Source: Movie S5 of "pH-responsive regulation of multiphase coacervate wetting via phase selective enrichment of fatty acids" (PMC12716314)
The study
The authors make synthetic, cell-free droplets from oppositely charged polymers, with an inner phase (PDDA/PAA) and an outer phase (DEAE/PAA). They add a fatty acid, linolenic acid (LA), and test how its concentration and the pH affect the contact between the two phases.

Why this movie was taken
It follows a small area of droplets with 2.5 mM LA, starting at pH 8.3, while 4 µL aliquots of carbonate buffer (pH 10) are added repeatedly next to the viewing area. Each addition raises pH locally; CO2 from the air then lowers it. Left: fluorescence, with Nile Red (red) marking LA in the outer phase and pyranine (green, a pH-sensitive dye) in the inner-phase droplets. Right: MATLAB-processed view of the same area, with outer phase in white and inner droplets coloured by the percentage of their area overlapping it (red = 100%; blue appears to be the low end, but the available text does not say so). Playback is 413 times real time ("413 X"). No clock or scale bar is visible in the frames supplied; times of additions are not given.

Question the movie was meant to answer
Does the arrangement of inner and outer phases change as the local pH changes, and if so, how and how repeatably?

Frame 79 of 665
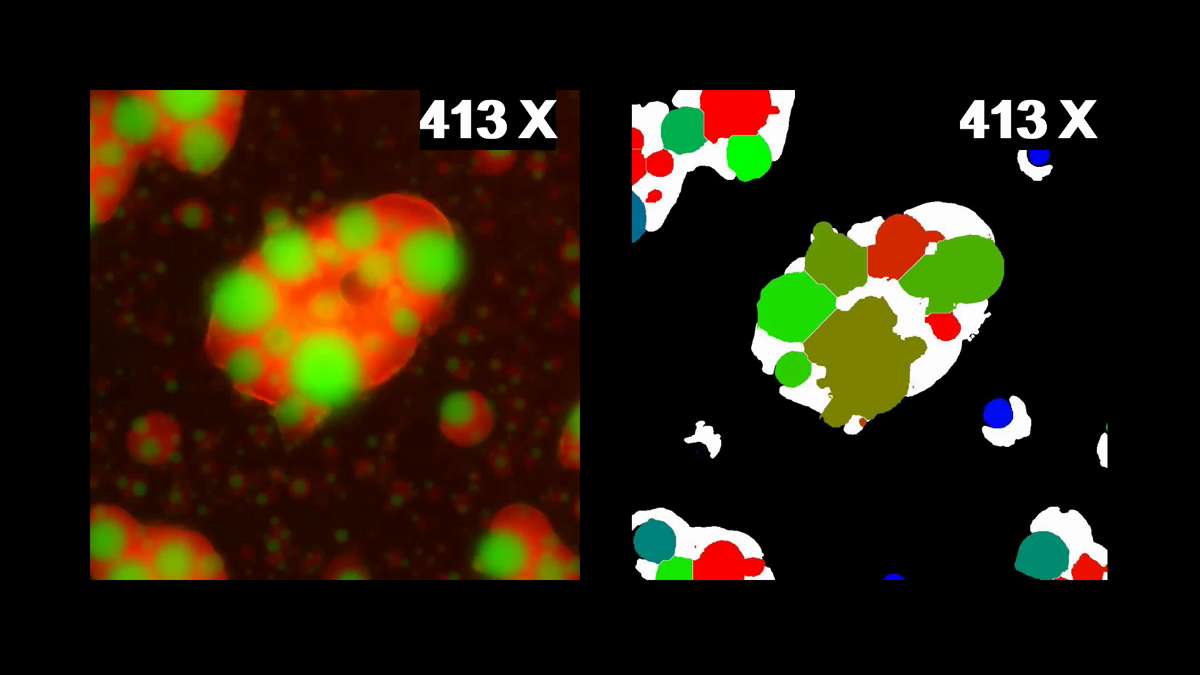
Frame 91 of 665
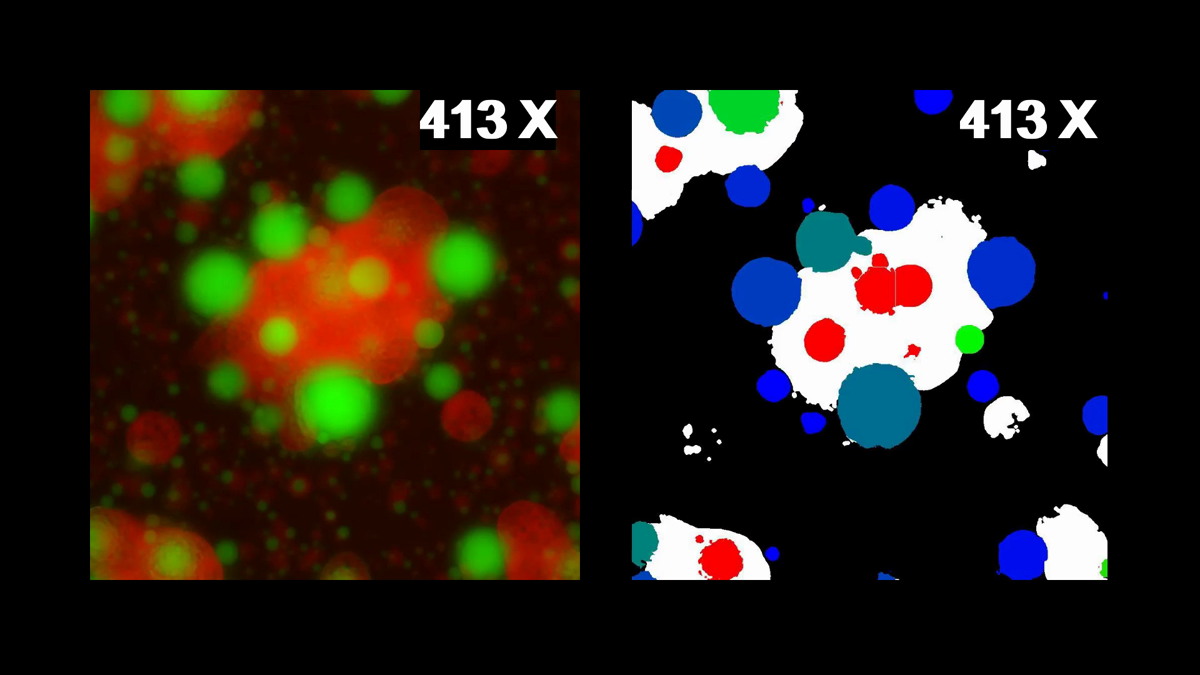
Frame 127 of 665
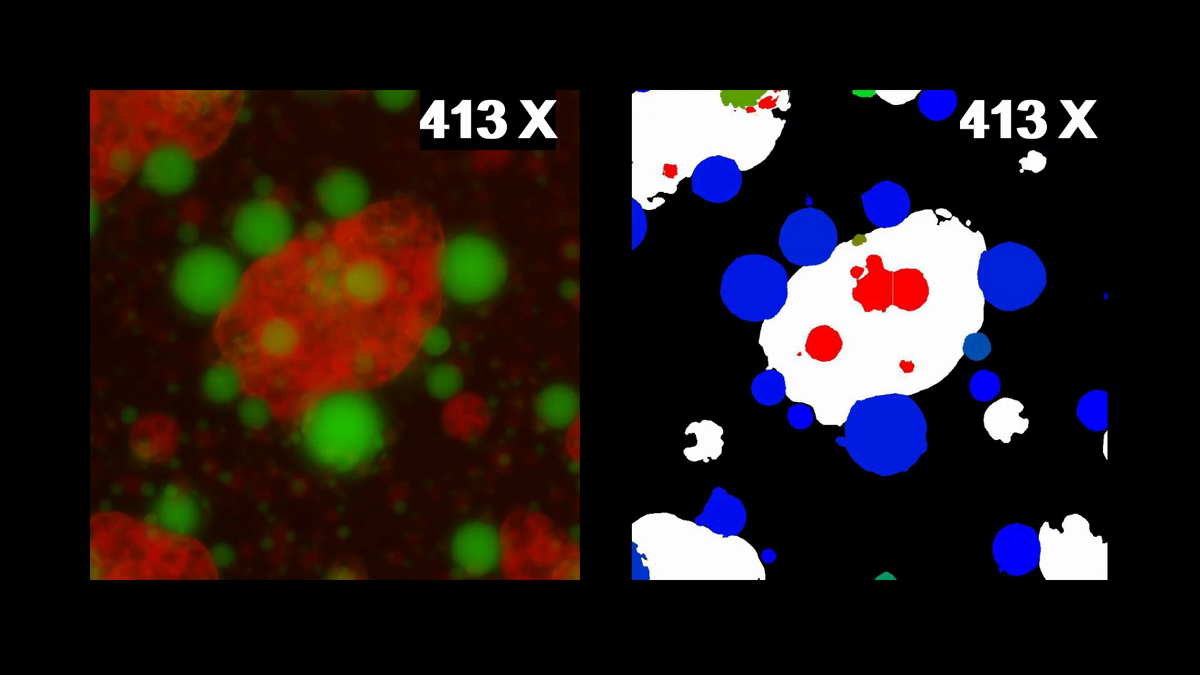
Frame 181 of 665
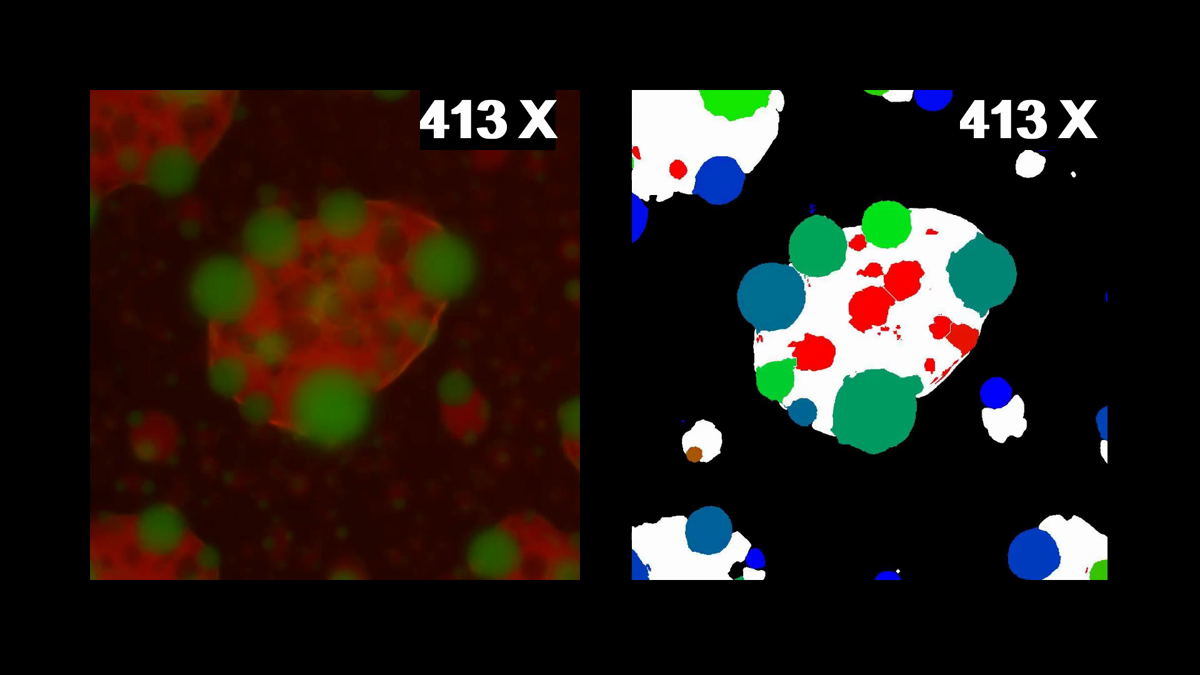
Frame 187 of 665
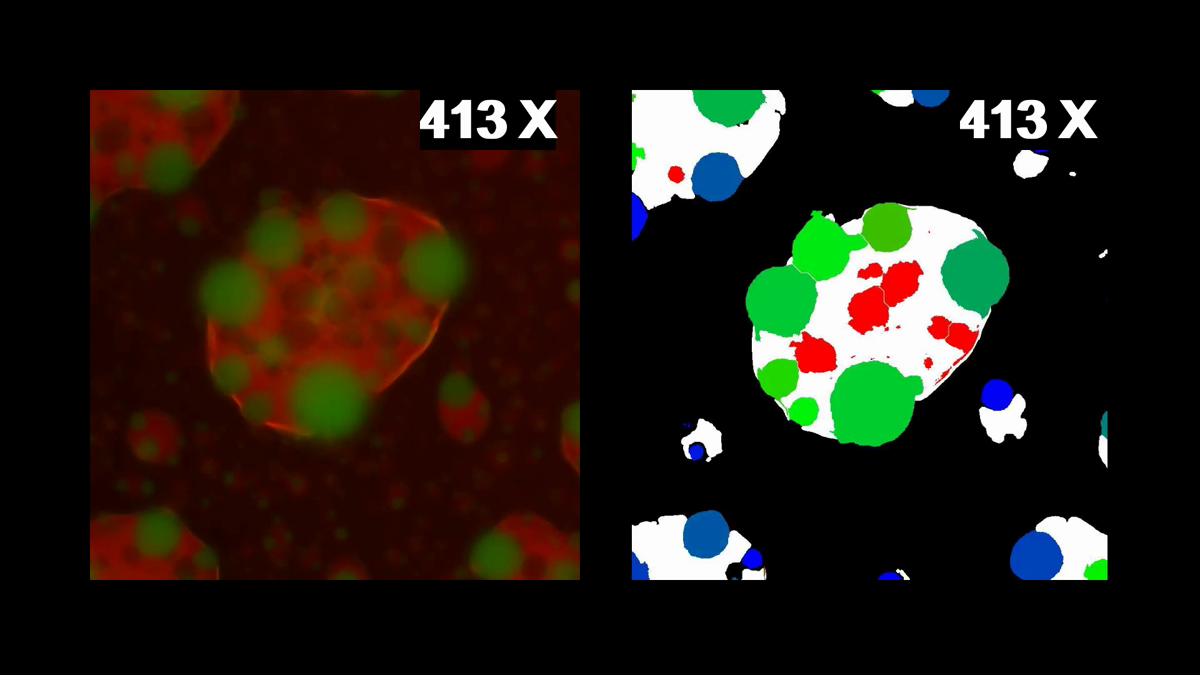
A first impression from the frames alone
One inner droplet is biased toward engulfment over several cycles, then fails to leave. Seen: at the second release (frame 91) the lower droplet keeps more overlap than the left- and right-flank droplets. It is higher again at 246 and 265. In the fourth return (321-340) it climbs to about half overlap and then nearly full, while the upper-left and right-flank droplets lag. At the fifth release (375) those two pop out, but the lower droplet, now apparently fused with neighbours, stays at full overlap to the end although it is the largest. Established: three uniform interfacial tensions predict the same contact angle for like droplets at any size, apart from line-tension or gravity effects. Inference: the droplet carries a local history, such as a different polymer or fatty acid load, pinning, a viscous outer-phase pocket, or a persistent pH gradient across the body. Lag in early cycles may predict later retention, so failure would be gradual and droplet-specific. Projection is the main alternative.

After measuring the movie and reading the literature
Merged inner droplet stays swallowed after last release
In one synthetic two-phase droplet body cycled by pH, the lower inner droplet (1 of 3 large ones compared) left like its neighbours for three releases, lagged modestly at the fourth, and stayed overlapped by the outer phase after the fifth, having grown, probably by merging, during an unfilmed gap.

The tests that would settle this could not be run: no z-stack, no reversed buffer side, no filming through the last addition, no independent repeat. What follows is one body in one run, plus the larger field of the same run.

The end state is real. After the fifth addition the lower droplet, 1 of 3 large ring droplets compared, stays at 99% overlap to the end, while the upper-left and right-flank droplets fall to 4% and 10%. Raw red inside it is 81 at frame 665, against 17-20 in the expelled two; while outside, it matched them. Outer phase lies over or under it; widefield images cannot say whether it is enclosed.

The gradual build-up mostly fails. In releases 2 and 3 it shows no excess over the upper-left droplet (21 against 24%, then 21 against 22%). A lead appears only from frame 247 and at release 4 (48 against 26 and 30% at frame 263), shrinking by frame 275. The top droplet contradicts prediction by early lag: at 3% in cycle 2, it was trapped first, from frame 243 to the end.

At frame 375 the recording is cut (gap in Fig. 3e). Across the cut its area rises from about 5,370 to about 8,080 pixels and nearby inner droplets vanish. Fusion is the natural inference; it was not seen.

In the larger field, with equal 36-frame windows, 5 of 10 fully overlapped droplets stayed after release 5 against 5 of 35 earlier (p = 0.029), and 0 of 54 partly overlapped ones stayed at >=90%. This is fragile: at 48 frames p = 0.24, and counting droplets that clearly left gives no difference (4 of 10 against 21 of 35, p = 0.30). Fusion is not general either: of four newly retained droplets only one grew clearly more than the expelled ones. Release overlap does correlate between successive cycles (rho 0.72-0.79), but 0.43 two cycles apart. That suggests droplet-specific bias in general, or fixed geometry, and does not explain this droplet.

The paper pictures the droplet in Fig. 3d without comment, averages over it in Fig. 3e, and describes fatigue as droplets staying dewetted; for oleic acid it reports failure to dewet and suggests ionic strength. Double-emulsion theory already predicts slow escape of enclosed cores.

Best reading: retention of a late-enclosed, probably fused droplet (about 45%), with projection (25%) and droplet-specific bias (20%) open. Modest interest: an ordinary kind of trapping that the average plot hides.

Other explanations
(a) Droplet-specific bias carried across cycles, about 20% as the cause for L. For: in S4, release overlap correlates between successive cycles among droplets below 90%: rho 0.79 (n=31), 0.73 (n=37), 0.72 (n=35); 0.67-0.73 after position, size and nearest neighbour are regressed out. Against: two cycles apart (227 to 465) it falls to 0.43 (n=34; partial 0.36); L showed no excess through release 3; the top droplet had the lowest overlap at release 2 yet was trapped first. Fixed geometry or height could give the same correlation.
(b) Projection, about 25%. For: widefield, no z data; L could sit above or below a spread outer layer without being enclosed. Against: a bright red rim hugs L, which does not exclude this.
(c) Persistent pH gradient, about 5%. Against: UL and R left while L and the top droplet, at opposite ends, stayed; in S4 the nearest neighbour's overlap predicts less (rho 0.10-0.36) than the droplet's own. One neighbour value (0.36, p = 0.027) does leave some local effect.
(d) Size alone, unlikely: UL was about as large as L before release 5 and left; S4 size against later overlap, 301 to 465, rho 0.06. Earlier intervals show a weak size effect (rho 0.37-0.43, p about 0.03), which counts against dismissing size fully.
(e) Segmentation artefact: excluded for L by raw red; not checked for the other S4 droplets, where no raw channel is shown. One S4 droplet (near 806,304) reads 99% at 375, 16% at 463 and 99% at 665, so colour labels or states can flip.

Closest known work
Nearest: PMC12716314 (source, opened): same run, pictures the retained droplet, reports fatigue and, for oleic acid, failure to dewet. Next: PMC6189964 (passages opened): double-emulsion dewetting model; dewetting time rises with outer-phase viscosity and outer/inner volume ratio, the drive is tiny while the core is still enclosed, and kinetics can leave a thermodynamically non-engulfed droplet partly engulfed. It differs in being single-core, without cycling or fusion. Left as new: only the per-droplet history (which droplets stay, and when) in one run. Also opened in passages: PMC12232295 (protein-controlled coacervate wetting), PMC13463552 (pH changes called fully reversible), PMC9828839 (kinetic control of multiphase transitions); none showed a retained inner droplet in the passages read. PMC8811844 (kinetically trapped FUS condensates): abstract only, a check.

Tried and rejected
Early lag of L predicting its retention: rejected; L matches UL in releases 2 and 3, and the top droplet reverses the prediction. Fusion as a general requirement: not supported (growth 0.96, 1.28, 1.9, 0.93). Late trapping in S4: significant at 36 frames, not at 48 frames and not by the <=30% criterion, so kept only as weak support; my first report's 5 of 36 against 6 of 11 used unequal windows and is replaced. Pure hole-filling artefact for L: rejected by raw red. First tracking script gave no output, replaced by; first raw-intensity read-out used a wrong panel offset and was redone in a check. In a check the 'L' column latched onto small inner droplets before frame 387 and is not used. S6 viewed only.

